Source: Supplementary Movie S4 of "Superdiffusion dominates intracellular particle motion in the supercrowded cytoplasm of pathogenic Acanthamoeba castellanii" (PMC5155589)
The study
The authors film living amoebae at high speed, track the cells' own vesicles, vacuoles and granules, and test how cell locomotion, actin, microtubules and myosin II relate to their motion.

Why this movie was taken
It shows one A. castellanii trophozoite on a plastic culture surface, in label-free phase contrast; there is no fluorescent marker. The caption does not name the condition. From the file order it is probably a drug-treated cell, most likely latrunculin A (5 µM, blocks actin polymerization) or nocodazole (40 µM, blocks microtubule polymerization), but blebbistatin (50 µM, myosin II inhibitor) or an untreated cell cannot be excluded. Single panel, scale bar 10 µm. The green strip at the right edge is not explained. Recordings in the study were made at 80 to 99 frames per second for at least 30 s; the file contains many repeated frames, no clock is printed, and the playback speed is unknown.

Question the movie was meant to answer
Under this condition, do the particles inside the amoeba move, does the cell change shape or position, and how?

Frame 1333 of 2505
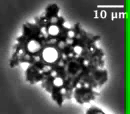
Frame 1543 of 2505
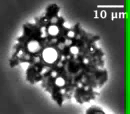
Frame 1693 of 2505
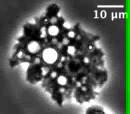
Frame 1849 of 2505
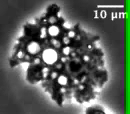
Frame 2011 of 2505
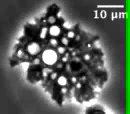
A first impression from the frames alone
The vacuole-nucleus axis turns by nearly 20 degrees inside a fixed margin. Seen, by rough measurement: the line from the largest vacuole to the nucleolus hardly changes direction up to frame 1333. It then turns steadily, by about 18 degrees in total, while their separation stays near 10-10.6 µm and the tip lobe keeps its place. The big vacuole beside the largest one, vesicles on the far side of the nucleus, the vacuole below it and a grey vesicle at the base of the tip lobe move in the same rotational sense. The 4-µm vacuole near the tip lobe, its smaller neighbour and the vesicles beneath the nucleus move against it. Inference: the cell centre may turn partly as a unit, by a weak vortex or by torque through a microtubule or actin network, with other local motion superposed.

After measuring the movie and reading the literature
Amoeba's crowded centre partly turns inside still outline
In one amoeba treated with a microtubule-blocking drug, the largest vacuole, the nucleus and most neighbouring vesicles shift round in the same direction by about 10 to 18 degrees late in the recording, while the cell's outer edge does not turn; an untreated crawling cell shows local turning at a similar rate per frame.

The cell is the nocodazole-treated amoeba of the paper's Fig. 8A. The first reader did not know that, and it makes torque through an intact microtubule array unlikely.

Three limits come first. Across the whole interior, rotation explains 4% of the variance and fails its test (p 0.24). There is one nocodazole cell, so repetition cannot be tested. And an untreated crawling cell, S1, shows a local turn of 10.9 degrees in about 660 file frames, the same rate per frame as the 18.0 degrees in about 1150 frames here. True frame timing is unknown.

The axis between the largest vacuole and the nucleolus does turn, from 28.0 to 11.7 degrees between frames 1331 and 2501. The vacuole sinks and the nucleus rises and moves right. The nuclear rim moves too, so this is not only a change in the nucleolus. The axis had already drifted 5 degrees before frame 1250 and then jumped back by 4 while the nucleus changed contrast and shape. The distance grew by about a tenth.

Within about 8-10 um the contents turn in part together. The best disc gives -12 to -14 degrees, R2 0.71-0.81, beyond the shuffled nulls; the first half over the same duration does not. A fixed set of 11 gives -10.6 degrees, R2 0.50, and 9 without the vacuole and nucleolus give -10.4. Optical flow gives -18 degrees against +2 in the first half, but includes a fast vesicle. The outline did not rotate. Beyond 28 px, 4 of 6 particles turn the other way. This is a sheared circulation, not a rigid core.

The nulls ignore coupling between neighbours and are easily beaten: frames 1-666 pass with another disc at -3.8 degrees, and a window of the motionless blebbistatin cell passes at -0.3 degrees. In a hand-centred disc, frames 1916-2496 alone show no rotation (p 0.28-0.66). I therefore hold a coherent circulation at about 0.6.

The cause is untested. Actomyosin flow is inferred from the near-still blebbistatin cell and from Caco-2 cells, where nucleus and cytoplasm rotate together and nocodazole has no effect (PMC12387757). A fast vesicle passing the vacuole probably contributes, but the vacuole moves before close contact and the turning remains without it.

The paper plots some tracks of this cell and reports no clear directionality. Figs 1, 3, 4, 6 and 9 were not opened. What is left as new is one modest case, in one amoeba, of a known kind of motion.

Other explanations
(a) Chance alignment of mechanically coupled local movements, no organised vortex: about 0.25. For: local fits of R2 0.4-0.6 occur in S1 and S3 and in this cell's first quarter; several bottom and right-hand vesicles turned the opposite way before frame 1250. Against: cumulative F 36-63 here against at most 21.5 in 8 other-movie windows (shorter for S1), and optical flow agrees.
(b) Displacement by the fast vesicle squeezing past the top of the largest vacuole: about 0.1 as main cause. For: its start coincides roughly with the vacuole's. Against: centre distance reaches about 13 px only at frames 2001-2100, after the vacuole had moved about 2 of 4 px; rotation persists without it. It inflates the flow figure of 18 deg.
(c) Whole-cell rotation, drift or turned field: excluded by margin rotation of 0 deg.
(d) Nucleolar tilt or refocus only: at most 0.03. It may explain the kink at frames 1250-1450, not the vacuole displacement or the fit without both end points.
(e) Microtubule torque: a rival for the driver, about 0.05, given nocodazole.
(f) Compression key frames every 15 file frames: an intensity effect; the smooth 4-px displacements are not explained by it.

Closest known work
PMC12387757 (opened at passages), nearest: in single Caco-2 cells nucleus and cytoplasm rotate together; latrunculin stops it, nocodazole does not affect it. Same: joint nucleus-cytoplasm turning with nocodazole present. Differs: epithelial, lasts over 8 h, always clockwise, about 50 deg per hour; here a partial turn under 20 deg, in one amoeba. Left as new: only the case in Acanthamoeba, with a large vacuole and nucleus displaced inside a still margin. PMC5155589 (source, opened): same cell, no rotation found in what I read. Not opened, abstract only: PMC2131778 (microtubule-based rotational streaming in Paramecium bursaria), PMC10100661 (Acanthamoeba nucleus and vacuole morphology after giant-virus infection), PMC9179490 (centrosome position relative to nucleus in Dictyostelium). Seven searches found no nucleus-vacuole vortex in Acanthamoeba; older literature outside PMC was not covered.

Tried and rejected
Rigid rotation of all interior particles (R2 0.04, p 0.24) and affine fit (worse leave-one-out error, frames 1331-2496) failed. Margin rotation and drift rejected, with a synthetic 5-deg control. Nucleolus-only tilt rejected by rim fit and by exclusion. Fast vesicle as sole origin rejected by exclusion. Half-windows 1331-1916 and 1916-2496 are sensitive to the fast vesicle in the disc search (p 0.02-0.23 and 0.02-0.09) and the second fails in the hand-centred disc (p 0.28-0.66). Claim that this cell turns faster than all others withdrawn: S1 windows are shorter and the per-frame rate matches. Small-vesicle tracks may swap identity; dropping the pair beneath the nucleus raised R2 to 0.75, a post hoc choice not used. Other-movie track discs were fixed in pixels although scales differ, and scale bars for the flow discs were read by eye.

